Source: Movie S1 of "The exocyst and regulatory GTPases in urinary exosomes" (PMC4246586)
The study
The authors work on kidney epithelial cells and human urine. They ask how primary cilia, small extracellular vesicles found in urine (exosome-like vesicles) and the exocyst, an eight-protein vesicle-trafficking complex, may be related. They use electron microscopy, proteomics and live imaging.

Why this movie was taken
It is the live-imaging part. Living MDCK type II cells (dog kidney tubule line) stably express Smoothened, a ciliary membrane protein, tagged with YFP; brighter grey means more Smoothened-YFP. No drug treatment is described. Cells were grown for 7 days on the underside of a Transwell filter, with the apical, cilium-bearing surface touching the glass, and filmed by spinning disk confocal microscopy. Single greyscale panel, one channel. The caption says the cilia and Smoothened-YFP are visualized. The printed clock runs from 00:00 to 02:48 over 169 frames; its units are not printed, but it is probably min:s, about 1 s per frame. Scale bar 5 µm.

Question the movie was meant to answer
In living cells, is there any interaction between small Smoothened-YFP-labelled vesicles and the primary cilium, and if so, where and of what kind?

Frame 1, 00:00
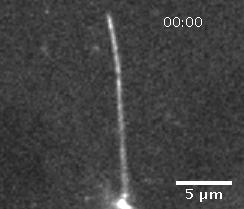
This MDCK cell has built a long primary cilium, a membrane-sheathed microtubule axoneme that grows from the basal body at its apical surface. In the tubule, such cilia project into the urinary space and sense flow and ligands. Smoothened is a seven-pass receptor of the Hedgehog pathway. Other work shows that it reaches the ciliary membrane from vesicles delivered near the base or by lateral movement from the plasma membrane, and that a diffusion barrier at the transition zone limits exchange. The exocyst helps target such vesicles.

Here Smoothened-YFP fills the whole shaft without Hedgehog stimulation being described, probably helped by overexpression. The cilium is about 16 µm long, gently curved and unbroken, and lies nearly flat in the focal plane, presumably against the glass. The signal is somewhat stronger in the distal half, which could reflect protein distribution or slight tilt out of focus. The intense mass at the proximal end is probably a pool of Smoothened at the ciliary base, perhaps in periciliary membrane or vesicles.

A few faint puncta lie off the shaft. They may be vesicles, inside the cell or in the fluid, but none is clearly attached. The movie now tests whether any vesicle contacts, joins or leaves the cilium.

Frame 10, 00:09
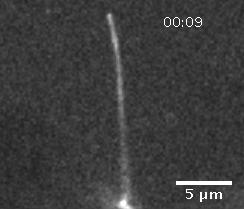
The cilium holds its length and gentle curve over these nine seconds, as expected of a shaft supported by stable axonemal microtubules, while small Smoothened-YFP particles move around it. The two puncta beside the distal shaft at the start are gone within about two seconds. That fits vesicles of roughly exosome size diffusing through fluid and out of the thin optical section, though quick transport inside the cell remains possible. Another faint punctum, a few micrometres from mid-shaft, stays almost in place, so it may be tethered to the glass or a membrane.

At 00:02 a punctum protrudes from one side of the distal shaft about 2 µm from the tip; at 00:03 only a weaker shoulder is left, about 1.5 µm from the tip, and a fainter punctum sits just off the same side at 00:06. These could be touches lasting a second or two: neither binding nor fusion is shown, and passage above or below the shaft would look the same. The proximal shaft dims to about half by 00:09 while the distal shaft loses only about a fifth, more likely from a small focus or tilt change than from Smoothened leaving.

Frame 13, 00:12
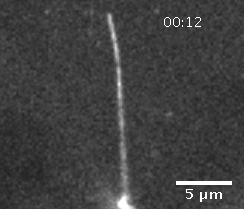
The cilium keeps its length and curve, and Smoothened-YFP comes back into view along the proximal shaft and basal pool within three seconds. This supports the earlier reading that the dimming was a slight tilt or focus change: the whole lower half sharpens together, with no front of protein spreading up from the base as fresh delivery should produce. The shaft looks slightly beaded, but its bright spots do not persist from second to second, so they cannot be read as intraflagellar transport or docked vesicles.

Smoothened-YFP particles continue to pass through the space around the cilium. One appears about 1.5 µm from the tip at 00:11 and is gone from that spot a second later, as expected of a small vesicle diffusing in fluid. At 00:12 another is distinct about 4 µm from mid-shaft, close to a faint spot at 00:09, so it could be a loosely held particle moving in and out of focus. None touches the cilium here.

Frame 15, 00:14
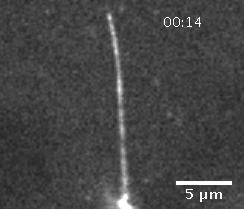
The particles around this cilium seem to fall into two groups, some held in place and others moving freely. The Smoothened-YFP particle about 4 µm from mid-shaft fades into a weak smear at 00:13, then is back at the same spot at 00:14. Another, some 5 to 6 µm to the side of the tip, also keeps its position. A freely diffusing vesicle of exosome size would usually move micrometres in a second, so these are probably tethered to the glass or a membrane, wobbling slightly in depth.

Other faint particles are seen only at 00:14, including one about 1 µm from the tip and one about 2 µm from the proximal shaft, as expected if mobile vesicles drift into the optical section. A gap still separates both from the cilium, so no contact is shown. The extreme tip looks slightly brighter, but in one frame this is no more than flicker, and cannot show Smoothened accumulating or a vesicle docking there. The shaft itself is unchanged.

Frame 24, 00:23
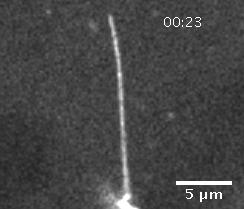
The cilium stays structurally steady and shows two possible brief vesicle touches, neither of which lasts. At 00:18 a Smoothened-YFP spot thickens one side about 0.6 µm from the tip, and at 00:22 a small bulge stands on the same side 2 to 3 µm from the tip. Each is gone in the next second, so no attachment or uptake is shown, and a vesicle passing above or below would look alike.

Several other particles behave as if held in place. The one about 4 µm from mid-shaft stays within a few tenths of a micrometre for nine seconds, brightening and fading without travelling, which strengthens the case for tethering with small movements through the optical section. A particle about 4 µm to the side of the tip recurs at one spot, brightest at 00:18. Closer in, a hazy patch 1.5 to 2 µm beside the distal shaft recurs at 00:19, 00:20, 00:22 and 00:23; it may be a loosely held vesicle, but a gap separates it from the ciliary membrane.

The punctum 1 µm from the tip at 00:14 has gone by 00:16, without visibly joining the cilium, so it most likely drifted away. Smoothened-YFP looks somewhat stronger along the proximal shaft from 00:18. No spot moves steadily up from the base, so a focus change explains this better than delivery.

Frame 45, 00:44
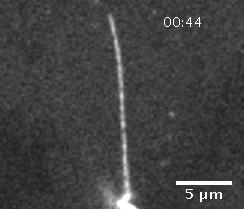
The cilium goes another 21 seconds with no lasting vesicle attachment or fusion, though Smoothened-YFP vesicles may touch its distal shaft briefly. A small bulge about 3.4 µm from the tip at 00:26 is followed at 00:27 by a spot on the same side 1.5 µm from the tip, and a slight bump appears 4 µm from the tip on the opposite side at 00:36. Each is absent a second later, so these are touches at most.

Free particles are common around the distal half. The brightest crosses the optical section only at 00:32, 2 µm from the shaft; others come within 1 to 1.5 µm at 00:28, 00:34 and 00:35 without visible contact, as expected of diffusing vesicles.

At least four others keep their places: the one 4 µm from mid-shaft, the one 4 µm to the side of the tip, the one 5 to 6 µm away on the other side, and the hazy one about 1.7 µm beside the distal shaft. The last fades and returns at one spot rather than leaving, which favours loose holding. All four are probably anchored to something other than the cilium, such as glass or a neighbouring membrane, though an unlabelled link to the cilium cannot be excluded for the nearest.

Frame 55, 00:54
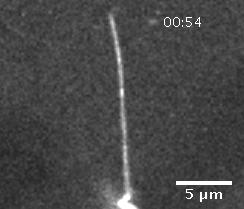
The cilium now gives the best evidence so far of brief contact with Smoothened-YFP vesicles, though fusion or release is not shown. At 00:45 a bump stands on one side of the distal shaft about 4 µm from the tip; at 00:46 the outline is smooth. At 00:47 a bright spot bulges from the opposite side about 4.6 µm from the tip and is gone a second later. At 00:49 the first side is thickened 2 to 3 µm from the tip; at 00:50 a distinct particle lies free about 1 µm off that side at the same level, with a hazier one across the shaft; at 00:51 a shoulder stands on that opposite side about 1.7 µm from the tip, and by 00:52 it has gone.

The order at 00:49 to 00:50 would fit a vesicle touching and then coming away, and at 00:50 to 00:51 another arriving. The bumps alternate between the two sides and leave smooth seconds between them, so several vesicles meeting the shaft in turn explain them more easily than one sliding along it. Passage just above or below could look the same.

The hazy particle about 1.7 µm beside the distal shaft is in view almost every second from 00:45 to 00:49 without closing its gap. A faint particle lies 2 to 2.5 µm from the shaft at 00:52 but cannot be linked to the shoulder. The bright spot mid-shaft at 00:54 does not protrude. The held particle beside mid-shaft has almost faded, as it has before.

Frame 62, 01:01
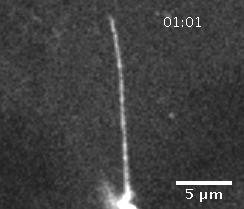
The cilium shows no vesicle attachment in these seven seconds, and the possible contacts near its tip do not continue: the shaft's outline stays smooth on both sides. The bright mid-shaft spot at 00:54 does not persist as a fixed site, so it does not look like a docked vesicle.

The particle about 4 µm from mid-shaft returns at 00:55, weakens at 00:56, and is clear from 00:58 to 01:01 at nearly the same place. Its fading was therefore not loss, which fits a tether that lets it wobble in depth. A hazy patch under 2 µm from the proximal shaft at 00:55 is gone a second later, and another spot nearly 3 µm from the proximal shaft is seen only at 00:57; both are probably mobile vesicles.

By 01:01 the proximal shaft and the haze beside the base are stronger while the tip is fainter. A slight tilt explains this better than Smoothened redistributing, since no spot travels along the shaft.

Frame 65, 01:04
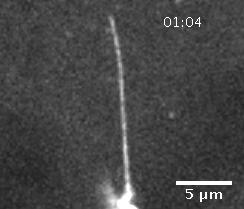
The cilium meets two more possible vesicles but forms no demonstrated attachment. At 01:02 a Smoothened-YFP spot stands clearly against one side of mid-shaft, about 6.5 µm from the tip, and is gone a second later. At 01:04 a shoulder of similar strength lies against the opposite side about 1.2 µm below the tip, in the region of the earlier possible touches. Each could be a vesicle arriving by diffusion and leaving again, but each appears in one frame, so binding would require it to stay.

The particle about 4 µm from mid-shaft holds its place throughout. The one about 4 µm to the side of the tip is seen at the same spot at 01:01 and 01:03, supporting tethering for both. Other faint particles beyond the tip change position each second, as mobile vesicles would, but cannot be tracked individually.

The basal pool and haze brighten at 01:03 as the distal shaft dims, then largely return by 01:04. This reversal fits another small tilt or focus change, not Smoothened delivery.

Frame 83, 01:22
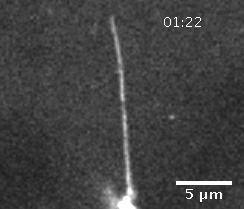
The cilium goes through these 18 seconds without gaining a vesicle, and free Smoothened-YFP particles become scarce around it. The shoulder near its tip at 01:04 is already absent at 01:05. If that was a vesicle, it touched for no more than a second or two and was not held by a stable bond. Its disappearance alone cannot distinguish departure from fusion, but no local brightening of the membrane supports fusion.

Bright particles crossing the field fall to a small fraction of their number in the first minute, and the distal shaft has also dimmed. Vesicles may have thinned out, but an optical section that has moved toward the cell surface would also miss those passing the distal shaft, so fewer contacts cannot be read as weaker binding.

The held particles remain. The hazy one about 1.7 µm beside the distal shaft is distinct from 01:09 to 01:11 and recurs up to 01:22, still with a gap. The one about 4 µm from mid-shaft dims from 01:12 to 01:17 and recovers by 01:18 in nearly the same place, as a tethered vesicle would. A bright spot on mid-shaft at 01:13 and a tiny spur about 5 µm from the tip at 01:22 are no stronger than ordinary unevenness of the shaft.

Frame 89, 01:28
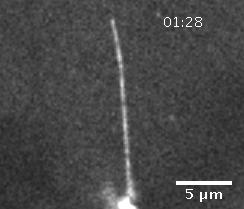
The cilium again gains no lasting vesicle. The tiny spur about 5 µm from its tip at 01:22 does not recur, so it gives no evidence of binding, and no spot moves along or away from the shaft to show transport or release.

The tethering interpretation extends to several particles. The one about 4 µm from mid-shaft stays in place, dimming at 01:25, recovering by 01:26 and fading again at 01:28. The one about 4 µm to the side of the tip is at its usual spot at 01:25 and 01:28, and the one 5 to 6 µm to the other side is faintly visible from 01:25 to 01:28. A hazy patch about 2 µm from the tip at 01:26 lies close to the place where a particle has recurred beside the distal shaft, so it is probably that loosely held vesicle rather than a new one passing.

Near the base, a very faint patch lies about 1 µm from the shaft at 01:23 and 01:24 and is absent at 01:25. Faint spots stood at the same place at 01:11 and 01:21, so it may be another held vesicle or a bit of apical membrane; delivery into the cilium is not shown.

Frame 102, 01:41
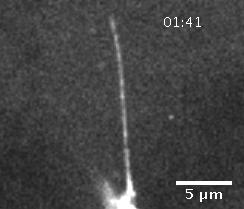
The cilium gains no visible vesicle in these 13 seconds, but a narrow break in Smoothened-YFP signal flickers in and out about 4 µm above its base. The shaft is continuous there to 01:36. The break is deep at 01:37, 01:39 and 01:41 and partly filled at 01:38 and 01:40, with a small sideways step of about a quarter of a micrometre across it. Both sides stay aligned and the signal returns within a second, so the axoneme has not severed, and lasting local loss of Smoothened is also excluded. A slight bend where the thin shaft falls between detector pixels fits better than any change in the membrane.

By 01:41 the basal pool and lowest 2 µm of shaft are much brighter while the tip is dim and blurred, the same reciprocal change that earlier reversed with tilt or focus. The haze beside the base now looks like a projection joined to the pool, so it may be folded apical membrane rather than separate vesicles. A faint spot about 1 µm from the lowest shaft, where one was seen before, shows at 01:40 and 01:41.

The tethered particle beside mid-shaft nearly fades at 01:34 and is sharp again by 01:39, unmoved. The hazy particle about 1.7 µm beside the distal shaft is distinct at 01:35 and again at 01:41, and makes no contact.

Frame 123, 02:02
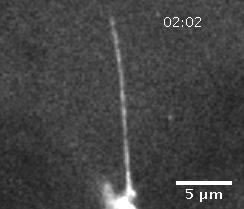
The cilium regains continuous Smoothened-YFP signal along its proximal shaft and again gains no visible lasting vesicle. The break about 4 µm above the base goes on flickering: it is partly filled from 01:42 to 01:44, deep again at 01:45 and 01:46, and bridged from 01:47 to 01:48 onward, with only weaker dips later. Such quick returns argue against a severed axoneme or loss of Smoothened, and single-molecule work shows Smoothened moving mostly by diffusion in the ciliary membrane (PMC3736543), which should smooth out a local deficit. A passing bend, sampled unevenly, remains the likelier cause.

The projection beside the base stays joined to the bright basal pool throughout, changing only slightly in outline. That persistence supports Smoothened-rich apical membrane, perhaps a fold, over a cluster of mobile vesicles. The faint spot about 1 µm from the lowest shaft recurs, for example at 01:43, 01:53 and 01:59, so it is probably held there.

The particle beside mid-shaft keeps its position while dimming by 01:56 to 01:58, consistent with its tether, though bleaching may contribute. A faint spot about 4 µm to the side of the tip at 02:02 is probably the other held particle returning to focus. The hazy particle beside the distal shaft recurs many times between 01:43 and 02:01, always about 1.7 µm away and without contact.

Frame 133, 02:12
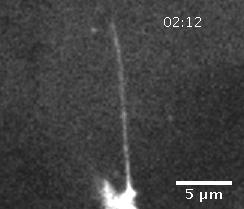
The cilium again gains no visible vesicle, while a Smoothened-YFP particle is held beside its tip. The faint spot about 1.7 µm to one side of the distal shaft is visible in most seconds from 02:03, stays within a few tenths of a micrometre, and is most distinct at 02:12. It occupies the same place as the hazy patch seen there since the first minute. A free vesicle of exosome size would have left within a second or so, so this one is probably held, perhaps to glass, a neighbouring membrane or an unlabelled link to the cilium. A gap remains, so contact is not shown.

The tethered particle beside mid-shaft disappears at 02:09 and is clear again at 02:10, so wobble in depth explains its dimming better than bleaching.

A narrow dip just above the base at 02:09 and 02:10 has filled by 02:12, while a small spot about 1.1 µm from the lowest shaft becomes visible from 02:10. The pool and apical projection then look brighter as the distal shaft fades, again suggesting tilt or focus change, not Smoothened moving between them.

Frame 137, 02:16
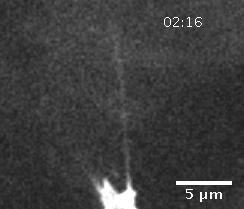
The cilium appears to be leaving the optical section, not losing Smoothened or shortening. From 02:13 to 02:16 its Smoothened-YFP signal falls by half or more along proximal, middle and distal shaft alike, leaving the tip faintest, while the lowest 1 to 2 µm, the basal pool and the apical projection stay bright and the projection grows sharper. The separate tethered particle beside mid-shaft is clear at 02:13, faint at 02:14 and then lost. Because the whole shaft and a structure off it fade together, a focal shift toward the cell surface fits better than the cilium tilting alone.

The particle beside the tip is no longer distinct at 02:13, but a weak spot is back at its place from 02:14 to 02:16. It is therefore still held, going in and out of focus, and neither departure nor joining is shown.

Near the base, a small spot about 1.1 µm from the shaft is visible from 02:14 to 02:16, at the place where it stood at 02:10 to 02:12. Its stable position suggests a held vesicle or a bit of the apical membrane; it does not approach the cilium.

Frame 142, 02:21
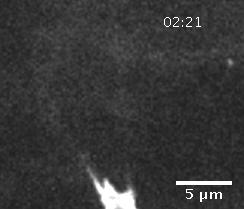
The cilium leaves the optical section completely by 02:21, almost certainly by a focal shift rather than by shedding or disassembly. Its shaft brightens at 02:17, weakens unevenly through 02:20, then disappears within one second, leaving a faint stump on the still-bright basal pool. Axoneme disassembly would be far slower, and the recovery at 02:17 argues against lasting loss of Smoothened. The tethered particle beside mid-shaft also returns faintly from 02:17 to 02:19 and is lost with the shaft.

The apical projection now shows a thin process about 3 µm long, only hinted at by a hazy edge before. It is too long to have grown in a second, so it was probably already there: a membrane fold, a microvillus or part of another cilium.

The particle about 1.7 µm beside the tip is distinct again at 02:18 and 02:19 at its old spot, supporting loose tethering without contact. The spot near the base persists until 02:20. At 02:21 a bright Smoothened-YFP particle appears about 10 µm away, too far to be linked to the cilium.

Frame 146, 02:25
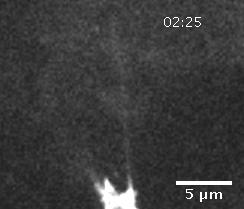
The cilium is returning to the optical section, which confirms that it was never shed or disassembled. Only hints of its shaft show at 02:23 and 02:24, but by 02:25 a faint Smoothened-YFP line about 10 µm long rises from the same base along its old course. Regrowing that length would take hours, so a focal shift back toward the glass must explain the recovery.

The thin process on the apical projection stays put from 02:21 to 02:24, then fades and looks shorter as the cilium returns. The two therefore lie at different depths, with the process probably closer to the cell surface. The bright particle about 10 µm away also holds its position for four frames and is lost at 02:25. It is probably held near that deeper level, on apical membrane or inside the cell.

A very faint spot about 1 µm from the proximal shaft at 02:25 may be the earlier held one. No vesicle contact is visible, though with most of the shaft out of focus until 02:25, one could have been missed.

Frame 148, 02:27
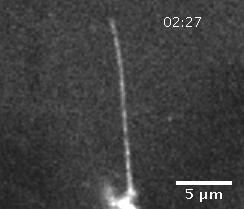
The cilium is back in the optical section at close to full length, about 15 µm, with its old curve and an unbroken shaft. At 02:26 only the proximal part had strengthened slightly, then the whole shaft became sharp within one second. Smoothened cannot refill a cilium that fast from its base, so the protein and axoneme were there throughout.

The tethered particle returns with the shaft, still about 4 µm from its middle. It therefore survived the focal shift at nearly the same depth as the cilium, which suits attachment to the glass, though an unseen membrane could also hold it.

The basal pool shrinks and the apical projection blurs as the shaft sharpens, supporting a deeper position for both. The small spot about 1 µm from the proximal shaft is still faintly visible at 02:26 but indistinct at 02:27, so it probably belongs to that deeper level, near the apical membrane. Only a trace of haze remains beside the tip, and no vesicle contact is visible.

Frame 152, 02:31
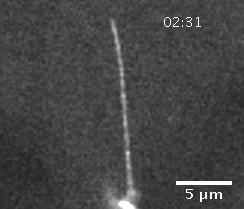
The cilium holds its full length and gentle curve for these four seconds and gains no visible vesicle. Its shaft stays sharp out to the tip while the basal pool looks smaller and the apical projection becomes a faint haze after 02:27. This fits an optical section that has settled at the cilium's level, above the apical membrane, rather than Smoothened leaving the base.

A bright Smoothened-YFP spot about 3.6 µm above the base stands out at 02:31. A weaker one lies at the same level at 02:30, and similarly at 02:27, but it is not distinct at 02:28. It neither protrudes nor travels, so it may be a local Smoothened-rich patch, but flicker is as likely and cargo transport or docking is not shown.

The tethered particle beside mid-shaft fades at 02:28, is clear at 02:29 and weakens again by 02:31 without moving sideways, as its wobble in depth predicts. The haze beside the tip is no longer distinct, so whether that particle is still held there is unknown.

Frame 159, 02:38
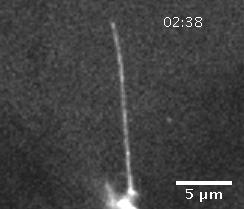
The cilium keeps its curve and gains no visible vesicle in these seven seconds, while the apical membrane around its base comes back into view. From 02:36, and most clearly at 02:38, the basal pool brightens, its projection sharpens into a short process, and a compact bright foot appears where the shaft meets the pool. The extreme tip fades by roughly 0.4 µm, so a small tilt or focus change explains this better than Smoothened delivery or shortening; no spot moves up the shaft.

The tethered particle beside mid-shaft flickers between faint and distinct, yet is clear at 02:38 just as the process sharpens. The two depths must therefore lie closer together than I implied, or the particle wobbles between them.

The spot about 3.6 µm above the base is indistinct from 02:32 to 02:34, but returns at the same level by 02:38. That recurrence makes a fixed Smoothened-rich patch somewhat more plausible than pure flicker, without showing a docked vesicle.

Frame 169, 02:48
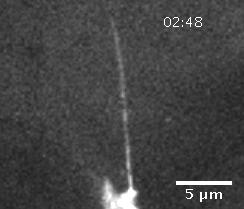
The cilium ends the movie intact, with no lasting vesicle attachment, fusion or release shown. Its extreme tip is visible again by 02:40 and still faintly at 02:48, so the earlier fading there was not shortening. From 02:43 the distal shaft dims as the basal pool and apical projection brighten, once more suggesting a tilt or focus shift toward the cell surface.

The shaft's uneven Smoothened-YFP pattern is partly stable. A modestly bright patch 3.5 to 3.7 µm above the base stays in place through most of this interval, and another about 6.3 µm up is strong for four seconds, 02:41 to 02:44, then weakens. Neither travels or protrudes, so they are not moving cargo; fixed Smoothened-rich patches are possible, but slight bends in depth and coarse sampling of so thin a shaft could look alike.

The particle beside mid-shaft is still visible at 02:48, supporting a tether independent of the cilium. The one about 1.7 µm beside the tip is seen again at 02:41 to 02:43 and 02:47. A faint spot just under 1 µm from the proximal shaft recurs at 02:40 and 02:45, perhaps the earlier held one.

Overall, vesicles come near the cilium and may briefly touch its distal shaft, all within the first 65 seconds and most convincingly between 00:45 and 00:51. One optical section cannot separate touching from passing above or below.

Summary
An MDCK primary cilium is a microtubule-supported antenna whose membrane carries receptors, here Smoothened-YFP, into the fluid. Smoothened fills the shaft, about 16 µm long, throughout the movie. Small Smoothened-YFP particles surround it in two groups. Mobile ones last a second or two, as diffusing vesicles would, and are common only in the first minute. Others stay at fixed places: about 4 µm from mid-shaft, about 4 and 5 to 6 µm either side of the tip, 1.7 µm beside the distal shaft, and, in the later part, 1.1 µm from the lowest shaft. These are probably tethered. Possible brief contacts occur at 00:02–00:03, 00:06, 00:18, 00:22, 00:26–00:27, 00:36, 00:45–00:51, 01:02 and 01:04, but none lasts and none as strong follows. A break in signal about 4 µm above the base flickers between 01:37 and 01:46 and closes by 01:48, so the axoneme was not severed. The cilium disappears at 02:21 and returns at nearly full length by 02:27, far too fast for disassembly and regrowth; a focal shift explains it. While it is out of view, Smoothened-rich apical membrane beside the base shows a thin process. The cilium ends intact, with no visible net gain or loss of Smoothened vesicles.

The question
The movie answers the question partly. Smoothened-YFP particles, probably vesicles, come near the cilium and may briefly touch it, mainly along the outer third of the shaft. The best evidence is 00:45–00:51, when bumps appear on alternate sides of the shaft 1.7 to 4.6 µm from the tip, and a free particle lies 1 µm off the shaft at 00:50, just after a thickening at the same level. Several vesicles touching in turn fit this better than one sliding along. Another particle sits about 1.7 µm beside the distal shaft, on and off, for most of the movie; its gap never closes. If the bumps are contacts, each lasts a second or two and is reversible. No frame shows lasting attachment, fusion, uptake or release. One optical section cannot separate touching from passing above or below, and the vesicles' source is unknown.

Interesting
1. The cilium and the tethered mid-shaft particle share most of a slow drift, then part slightly. Both shift about 0.4 to 0.5 µm toward the base over the movie and about 0.2 to 0.3 µm sideways in the first minute. The particle then drifts back while the proximal shaft goes on, reaching about 0.4 µm in all, so the gap between them narrows from about 4.3 to 4.0 µm. The shared part is probably movement of the whole preparation; the rest could be the cell creeping or the shaft pivoting. I am moderately sure. Fixed beads on the glass, filmed in three dimensions, would test this.

2. Smoothened is abundant in an apical projection beside the base, with a process about 3 µm long at 02:21. This could be a membrane fold, a microvillus or part of another cilium, and possibly a vesicle source. I am sure of the structure, not its identity. Actin and acetylated tubulin labelling with electron microscopy would identify it; fast volume imaging could catch budding.

3. Possible contacts cluster in space and time. In the first 65 seconds, 13 strong signals lie close beside the outer 6 µm of shaft and only one beside the next 8 µm; later there are none beside the outer 6 µm until the cilium leaves focus, nor after it returns. The distal membrane might bind vesicles weakly, or that region may be better exposed or focused early on: free particles become scarce and the distal shaft dims over the same period. I am sure of the clustering, unsure of its cause. Two-colour volume imaging of added labelled vesicles, with inert beads as controls, would compare dwell times along the shaft.

